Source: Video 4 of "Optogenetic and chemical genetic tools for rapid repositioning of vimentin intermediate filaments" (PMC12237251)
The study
The authors build tools that link vimentin intermediate filaments to microtubule motors on demand, with a drug or with blue light, and examine vimentin and other cell structures in cultured cells.

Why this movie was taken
It tests the light-controlled version over a period with blue light and a long period without it. A live U2OS cell co-expresses vimentin tagged with mCherry and SspB (Vim-mCh-SspB) and a minus end-directed kinesin motor fused to iLID and GFP (iLID-GFP-GCN4-ppKin14). Blue light makes iLID bind SspB, an interaction that is reversible in the dark. The whole cell received 1 s of 488 nm light every 30 s for 30 min, then was imaged for about 4 h without blue light. A blue dot at top right marks the illumination period. Single panel, spinning disc confocal, showing only Vim-mCh-SspB in inverted grey (darker means more signal). The printed clock is hh:mm, from 00:00 to 04:35. Scale bar 10 µm.

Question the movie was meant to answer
How, if at all, does the distribution of tagged vimentin in the cell change during blue light and after it is switched off?

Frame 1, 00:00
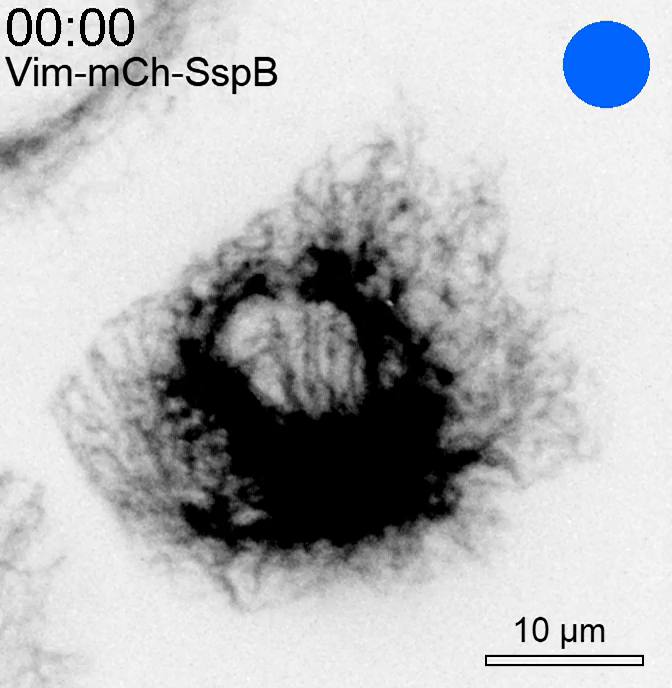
Vimentin forms the intermediate filament network of this U2OS cell: flexible, non-polar filaments that normally spread from a cage around the nucleus toward the periphery. Their layout depends largely on microtubules: in other cells, kinesin-1 carries filaments outward, dynein pulls them inward, and crosslinkers and actin flow add to the balance. Here that balance can be tipped. Blue light opens iLID on the ppKin14 motor so that it grips SspB on vimentin, and clustering by GCN4 should let this plant kinesin walk processively to microtubule minus ends, which in such cells lie mostly near the centrosome and Golgi. In darkness the bond lapses within minutes or less, so the experiment asks whether a motor pull can gather the network, and whether the cell re-spreads it once released.

Illumination is just beginning, and the network is still extended. Vimentin is densest in a thick mass beside and around the nucleus, which shows as a paler oval crossed by filament bundles above or below it. From there a finer, wavy meshwork reaches outward on all sides. The perinuclear mass is saturated at this contrast, so the peripheral filaments will be the better readout. Motor and microtubules are not shown; the dense mass alone cannot prove prior motor pulling.

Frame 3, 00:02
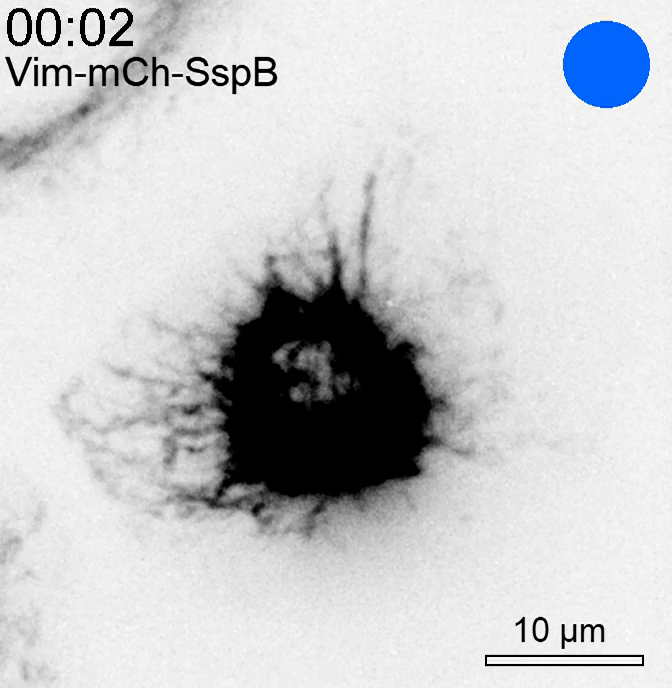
The coupled motors are now hauling the vimentin network inward, and two minutes of pulses are enough to collapse most of it. By the first minute the outer meshwork has thinned on nearly every side. By the second, the side opposite the remaining left-hand strands has lost almost all its filaments, roughly 10 µm of retreat, and the perinuclear mass has become compact and sharp-edged. Filaments probably pile up over and around the nucleus, since its pale window shrinks sharply, though nuclear deformation could contribute.

Straight radial strands replace the wavy mesh, as expected if filaments are pulled taut along microtubules while their outer ends stay entangled or anchored. The strands on one flank still reach near their original limit, which argues against simple retraction of the whole cell there, though no cell-edge marker is shown. Gathering fits better than disassembly, as the mass darkens over the nucleus while the periphery empties, but saturation prevents an exact tally.

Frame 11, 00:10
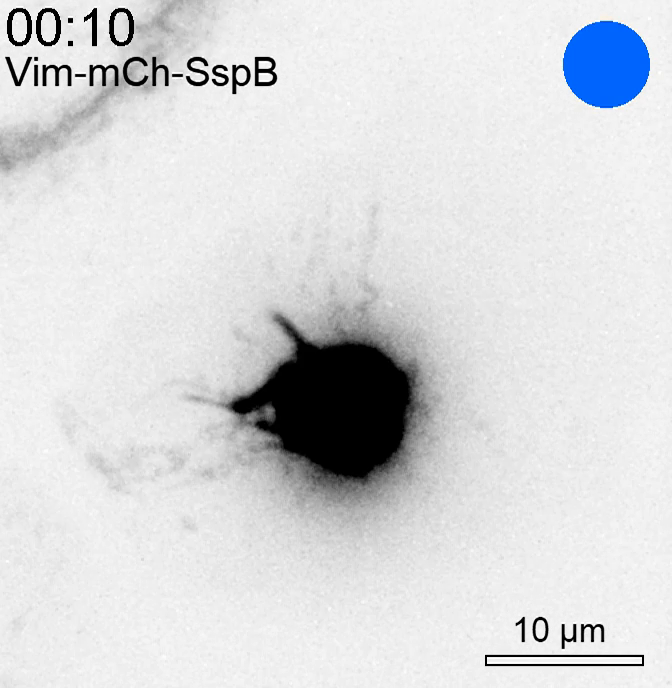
The motors finish most of the gathering in this interval, packing the vimentin into a smooth, nearly round ball. The mass shrinks from about 13 µm to about 9 µm across, mostly by 00:06, then changes little. Such slowing is expected once most filaments reach the region of microtubule minus ends and the packed network resists further compression. The nuclear window closes by 00:03, but part of its former area later clears, so the ball probably moves partly off the nucleus rather than staying draped over it.

The stubborn flank now gives way: its strands thin and merge into thick stubs rooted in the ball. One stub lengthens outward between 00:09 and 00:10, perhaps a bundle drawn out along microtubules whose minus ends lie away from the centre. Faint strands persist near their original outer reach, suggesting that a minority of filaments is anchored or poorly coupled to motors. Bleaching may add to their fading.

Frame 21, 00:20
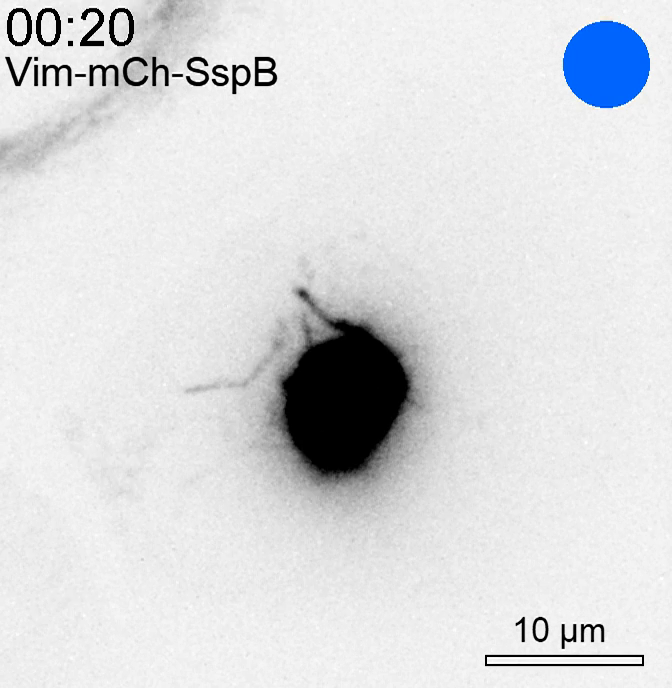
The motors now mainly hold and remodel a collapsed network, with little further compaction. The ball changes from roughly round to a smooth oval of about 8 by 9.5 µm, so the vimentin mass can still rearrange under load. Its thick left-hand stub shrinks to a dense knot by 00:13, which at 00:14 sits just off the ball, apparently detached at this contrast, and has broken up or been pulled in by 00:16. A thin strand remains, so the dense vimentin is lost from the flank while a filament that resists the pull stays behind.

That strand's outer tip stays nearly fixed while its inner part bends toward the top of the ball, as expected if the tip is anchored and the ball shifts or partly turns. The other stub's base moves the same way, consistent with uneven motor pull swinging the ball around. This stub thins but gains less than 1 µm, which gives weak support to the earlier idea of sustained outward hauling.

Most remaining peripheral strands fade, mainly after 00:13. Motors may have reeled some in, but those that dim in place could instead be bleaching or leaving focus, and vimentin in a neighbouring cell dims over the same minutes.

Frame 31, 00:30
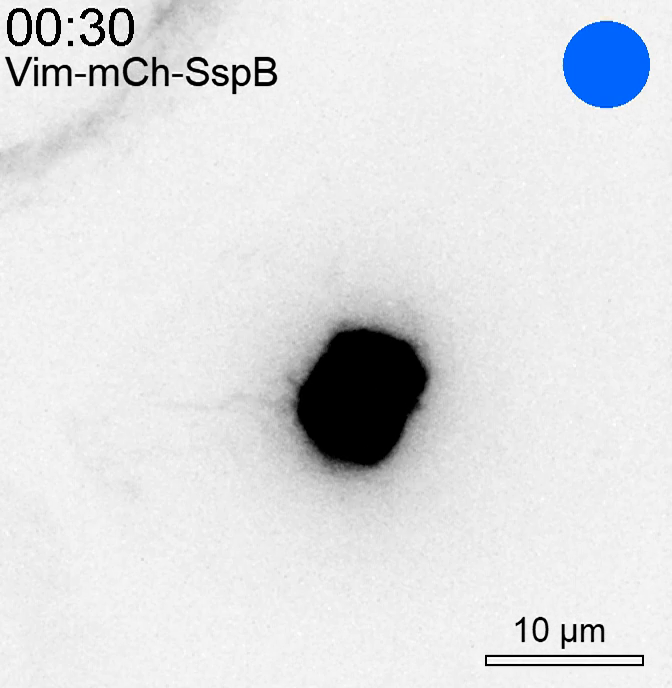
The motors clear up the last large projection, so the illumination period ends with almost all visible vimentin in one compact mass. The remaining stub is only slightly shorter at 00:22, then kinks and shortens abruptly at 00:23, still stands nearly 2 µm out at 00:24, is a small nub at 00:25 and has merged smoothly by 00:30. This inward collapse weakens my earlier suggestion that the stub was being hauled outward; a bundle that was slow to be reeled in, perhaps until a tether gave way, now seems likelier.

The thin left-hand strand straightens between 00:23 and 00:25, as if pulled taut, then becomes wavy and fainter by 00:30, probably as tension drops. Its outer part stays in place, so a few filaments still resist gathering. Bleaching probably adds to the dimming, because vimentin in a neighbouring cell has faded by more than half since the start. The ball shifts about 1 µm away from the strand's side and stays oval, about 7.5 by 9 µm, without clear further compaction. Packing has apparently reached a plateau, giving a stable starting point for testing recovery in the dark.

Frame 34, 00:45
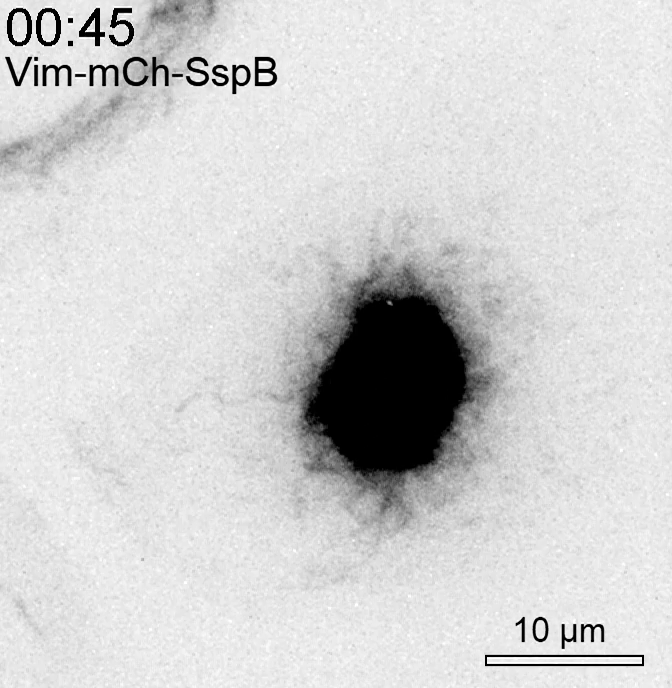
Once the light goes off, the vimentin ball begins to loosen and send filaments back out. At 00:35 it is still mostly smooth-edged; by 00:40 a fuzzy fringe appears at its two ends, and by 00:45 wispy, roughly radial filaments surround it, the farthest about 5–7 µm from its surface. The ball's apparent jump in size at 00:35 is a display change, since contrast roughly doubles across the whole field. The display is then steady, and the dense core grows from about 8 by 10 µm at 00:35 to 9 by 11.5 µm at 00:45, its area rising by about a quarter. The packed vimentin therefore does swell or loosen as its edge turns fibrous.

The iLID–SspB bond should lapse within minutes, so the slower escape suggests that entanglement in the packed ball limits recovery. Endogenous kinesin-1 probably draws loosened filaments along microtubules; elastic swelling could contribute, and neither is shown directly. The old left-hand strand stays thin and wavy, as if slack, so most early spreading starts from the ball itself. The ball also shifts nearly 2 µm away from that strand, perhaps with the nucleus or cell.

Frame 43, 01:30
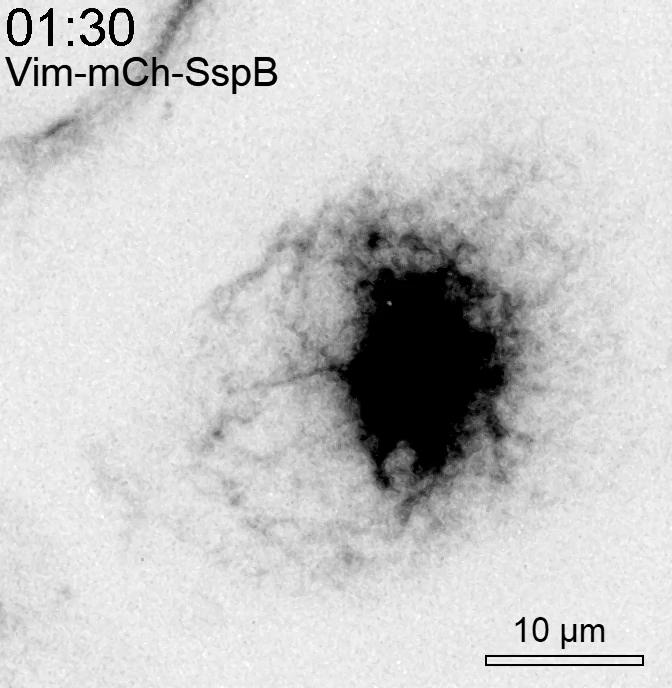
Freed from the motors, the vimentin ball keeps unravelling, and its filaments are rebuilding a network around it. Mostly radial wisps lengthen until about 01:10; by 01:15 filaments surround the ball, including long arcs about 10 µm out on the left flank. By 01:20–01:30 much of the fringe is a curly, interlinked mesh, which supports real filament release over a display change.

The ball also loosens at its surface: small spikes from 01:00 become a ragged outline by 01:30, with a notch at its lower end. Its core stays saturated, so the amount released cannot be measured.

In other cells kinesin-1 moves vimentin filaments micrometres within seconds, so this slow, uneven spread probably reflects disentangling more than transport; subunit exchange may help. The core shifts another 2 µm or so from the left flank, where a straight strand now runs to it, possibly under tension. The arcs there may skirt the nucleus, which is unmarked.

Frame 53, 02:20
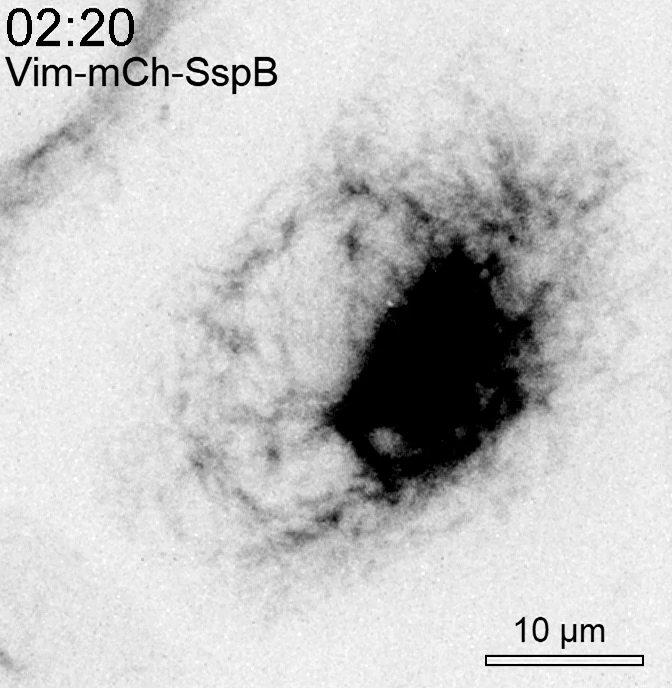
The released filaments are rebuilding a cage-like network, while the remaining core is reshaped more than it is dispersed. Between 01:45 and 02:10 curved bundles link into an arc from the core's upper end around the left flank, enclosing a pale oval about 10 µm across. This strengthens the idea that they skirt the unmarked nucleus. The core's facing side becomes straight, as if the packed vimentin is pressed against the nuclear surface.

The core tilts and lengthens to about 16 µm, so it behaves as a deformable mass. Gaps open at its lower end from 01:55, and one settles into a rounded clearing about 2 µm wide, perhaps local loosening or an excluded organelle. Filaments reach roughly 10 µm beyond the upper end, and bundles thicken below the presumed nucleus, but the lower right side stays sparse. Such uneven recovery fits local disentangling plus transport along available microtubules, though cell shape change could contribute. The straight left-hand strand is gone by 01:40, perhaps released or out of focus.

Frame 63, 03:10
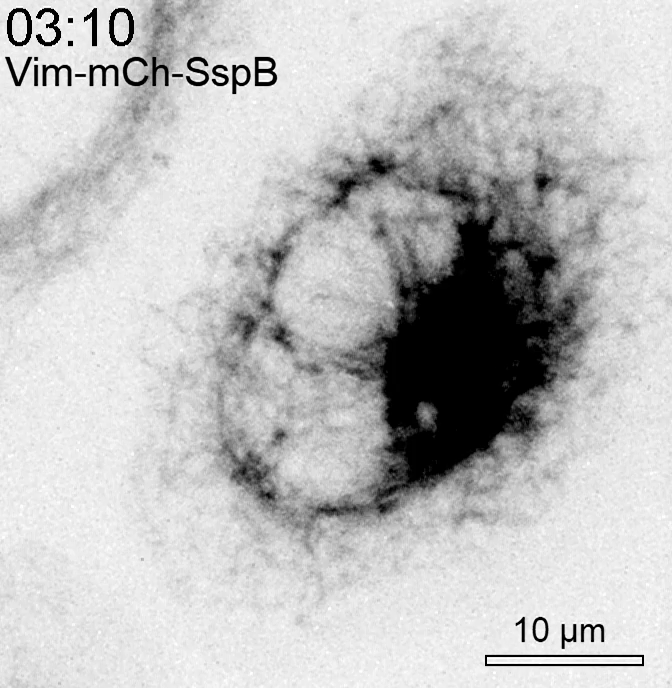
The released vimentin is consolidating into a bundled perinuclear cage, while the packed core remains largely intact 2 h 40 min after the light went off. The loose arc tightens into a nearly continuous rim around a space about 22 µm long, joined to the core at both ends. Bundles now cross the enclosed space: a thin strand is distinct at 02:40–02:45, barely visible at 02:50, clear again at 03:00 and a thicker band by 03:10. It separates a rounded compartment about 8 µm wide from a larger one below, with a smaller one near the core's upper end.

These divisions weaken my earlier reading of a single nuclear oval, but the strand's coming and going could equally be filaments moving, or a small focus shift, over one body. The filaments may cross above or below one nucleus, indent a lobed nucleus, or separate it from other organelles; a DNA marker would decide.

The core's facing edge retreats at its lower corner and curves around the upper compartment, so the core still deforms, and its far side frays. A fine mesh lies outside the rim, and the lower right is less bare. Lateral bundling probably strengthens the rim as disentangling and transport supply filaments, but saturation hides how much the core loses.

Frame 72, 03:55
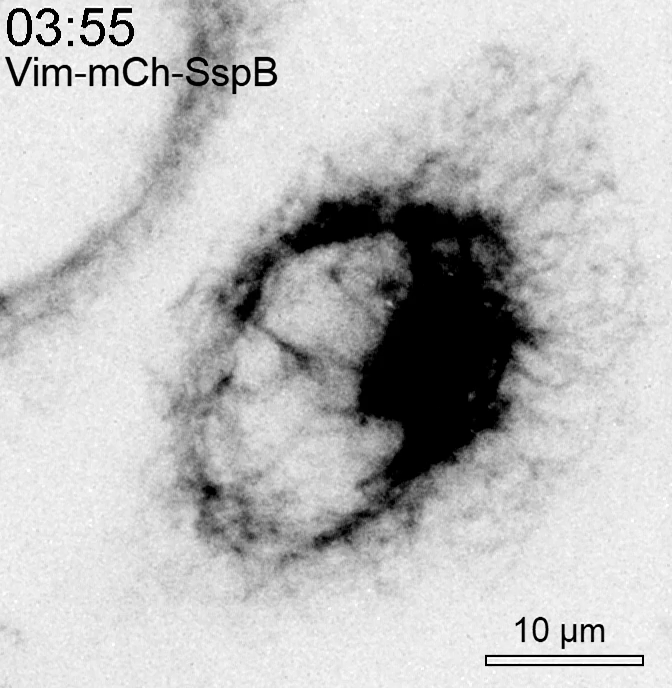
The cage is gaining vimentin unevenly, with the dense material now spreading around the upper end of the enclosed space. From 03:20 the rim there thickens. By 03:30 a thick arm links it to the core, and by 03:55 core and rim form one saturated band 2–3 µm wide. Over the same time the left and lower rim, a tight bundle at 03:20–03:25, loosens into a broader mesh by 03:40, so the cage strengthens at one end while it unravels at the other; this also argues against a simple display change. The band may be fed by filaments sliding or unpacking from the core, or by nearby mesh bundling inward; saturation prevents a choice.

The core's lower clearing opens into the enclosed space by about 03:30, leaving a blunt wedge of packed vimentin where the cross-band attaches. The strand dividing the upper compartments breaks into wisps and spots by 03:50, while the larger outline persists. This favours mobile filaments crossing one body, probably a nucleus, perhaps grooved at the cross-band, over separate compartments.

Fine filaments reach roughly 7–10 µm beyond the upper and right flanks. The network is now about 45 µm long and 28 µm across, against 35 by 28 µm at the start, so its reach has recovered although its arrangement has not.

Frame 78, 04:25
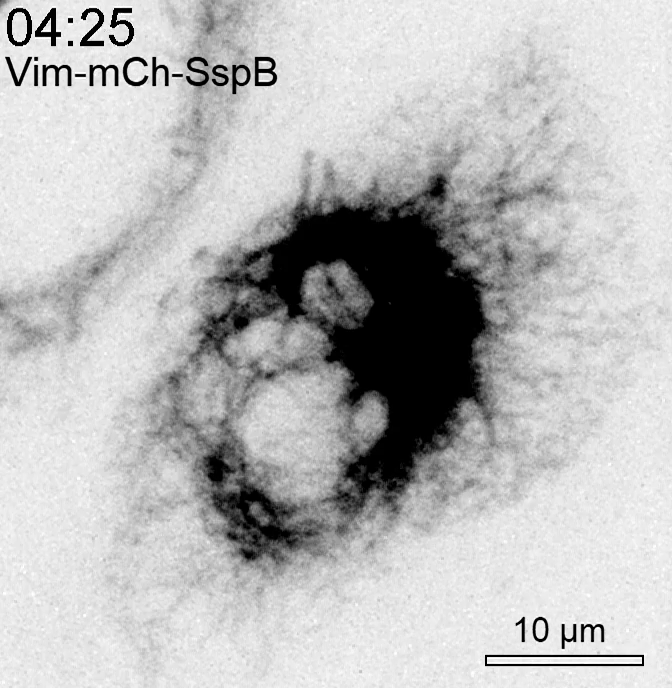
Vimentin is closing in around the enclosed space and dividing it into several rounded compartments, while the finer network keeps spreading outside. A strand isolates a pocket about 3 µm long beside the core by 04:10–04:15, as the main lower compartment rounds up to about 7–8 µm. The upper compartment then narrows quickly, from about 8 to 4.5 µm, with dense vimentin on nearly all sides by 04:25.

These smooth, separately bounded lobes weaken my reading of one body crossed by mobile filaments. A nucleus indented by vimentin bundles, or already lobed, now seems more likely, though vacuoles or a shifting optical plane could look similar.

The core's outer edge moves roughly 2–3 µm toward the compartments, so the dense mass is partly relocating, not simply growing. Straight spikes appear on the upper flank, radial bundles sharpen at the upper right, and faint filaments reach farther beyond the lower left rim. This fits continued outward transport, but nearly four hours of darkness have not dispersed the core.

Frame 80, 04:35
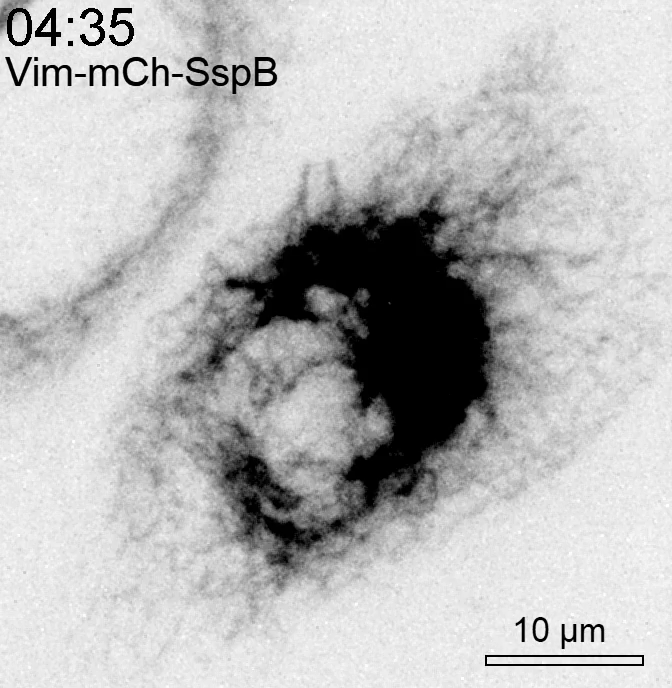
Vimentin ends the movie re-spread but rearranged: about 4 h after the light went off, a fine filament network again reaches at least as far as at the start, while a large packed core remains beside the enclosed space. The network now spans about 46–50 µm along its long axis and 30 µm across, against 35 by 28 µm originally, so the cell itself has probably elongated too; no cell-edge marker is shown. Radial filaments reach roughly 10–14 µm beyond the dense material at the upper right and lower left. A thick bundle at the upper right at 04:30 gives way to thinner strands by 04:35, so the network is still remodelling.

Dense vimentin fills most of the upper compartment by 04:30, leaving small gaps. The strand closing off the pocket beside the core is sharp at 04:30 but largely gone by 04:35, and the cross-strand breaks up, revealing a more continuous outline about 9–12 by 13 µm. This weakens my lobed-nucleus reading and again favours filaments crossing one body, probably the nucleus, though focus shifts could contribute.

The light-driven collapse is therefore fast, and recovery is slow. Filament reach returns, but the dense core does not disperse, probably because releasing the motors does not quickly undo entanglement. Saturation prevents measuring how much vimentin escaped.

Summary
Vimentin filaments lack polarity, so their layout depends on what pulls or anchors them. Here blue light couples them to a clustered minus end-directed kinesin. At 00:00 the network spans about 35 by 28 µm, with a dense mass beside a pale, probably nuclear, oval. By 00:02 the motors have stripped about three quarters of the peripheral signal, and by 00:10 they have packed the vimentin into a ball about 9 µm across. Little further compaction follows, though the last thick projection merges by 00:30.

After light-off, filaments visibly emerge from about 00:40, surround the ball by 01:15–01:30 and bundle into a perinuclear cage by 03:10. By 04:35 fine filaments span about 46–50 µm along the network's long axis and 30 µm across, so their reach exceeds the original in one direction; the cell has probably elongated. A saturated mass still sits beside the cage, but the cell began with a dense mass too. Outward transport and disentangling probably drive recovery, but microtubules and motors are unseen.

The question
Blue light moves most visible vimentin from an extended network into one compact mass, mainly within 2–10 minutes (00:00, 00:02, 00:10), and the mass persists to 00:30. In the dark it loosens over hours and a spread network re-forms (00:45, 01:30, 03:10, 04:35). The final network matches or exceeds the first in span and again has a dense perinuclear region, but differs in shape, filament arrangement and local density.

The movie clearly shows rapid collapse and slow, substantial redistribution in this cell. It answers only partly how complete recovery is: the mass is saturated, a neighbouring cell fades by more than half during illumination, probably by bleaching, and display contrast roughly doubles at 00:35, so amounts cannot be compared across light-off. This cell has no record before light. Another U2OS cell of the study kept its vimentin nearly in place for 5 min before light, then lost most of its outer vimentin over 25 min of pulses, which supports light as the trigger. With no motor-free control, mechanism is not proven.

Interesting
1. Release takes tens of minutes although iLID–SspB should dissociate within minutes. Entanglement or crosslinking in the packed ball may be limiting (moderately confident); residual motor binding is an alternative. Image the motor alongside vimentin, vary illumination time, and deplete kinesin-1 or plectin. Photoconverted vimentin would separate filament escape from subunit exchange or new synthesis.

2. A thin left-hand strand keeps its outer end in place through 00:30 while its inner part bends, tightens and slackens. It may be anchored, perhaps to adhesions or actin (low to moderate confidence), or simply poorly bound by motor. Label adhesions, actin and motor, then cut the strand by laser and measure recoil.

3. From 03:10 to 04:35, bundles repeatedly divide the enclosed space into rounded compartments and then open again. They could be crossing or indenting the nucleus (low confidence); vacuoles or focus shifts are alternatives. In another cell of the study, light-gathered vimentin ringed the nucleus, so a nuclear cage is plausible. Take z-stacks with DNA, lamin and membrane markers, and compare unilluminated cells.

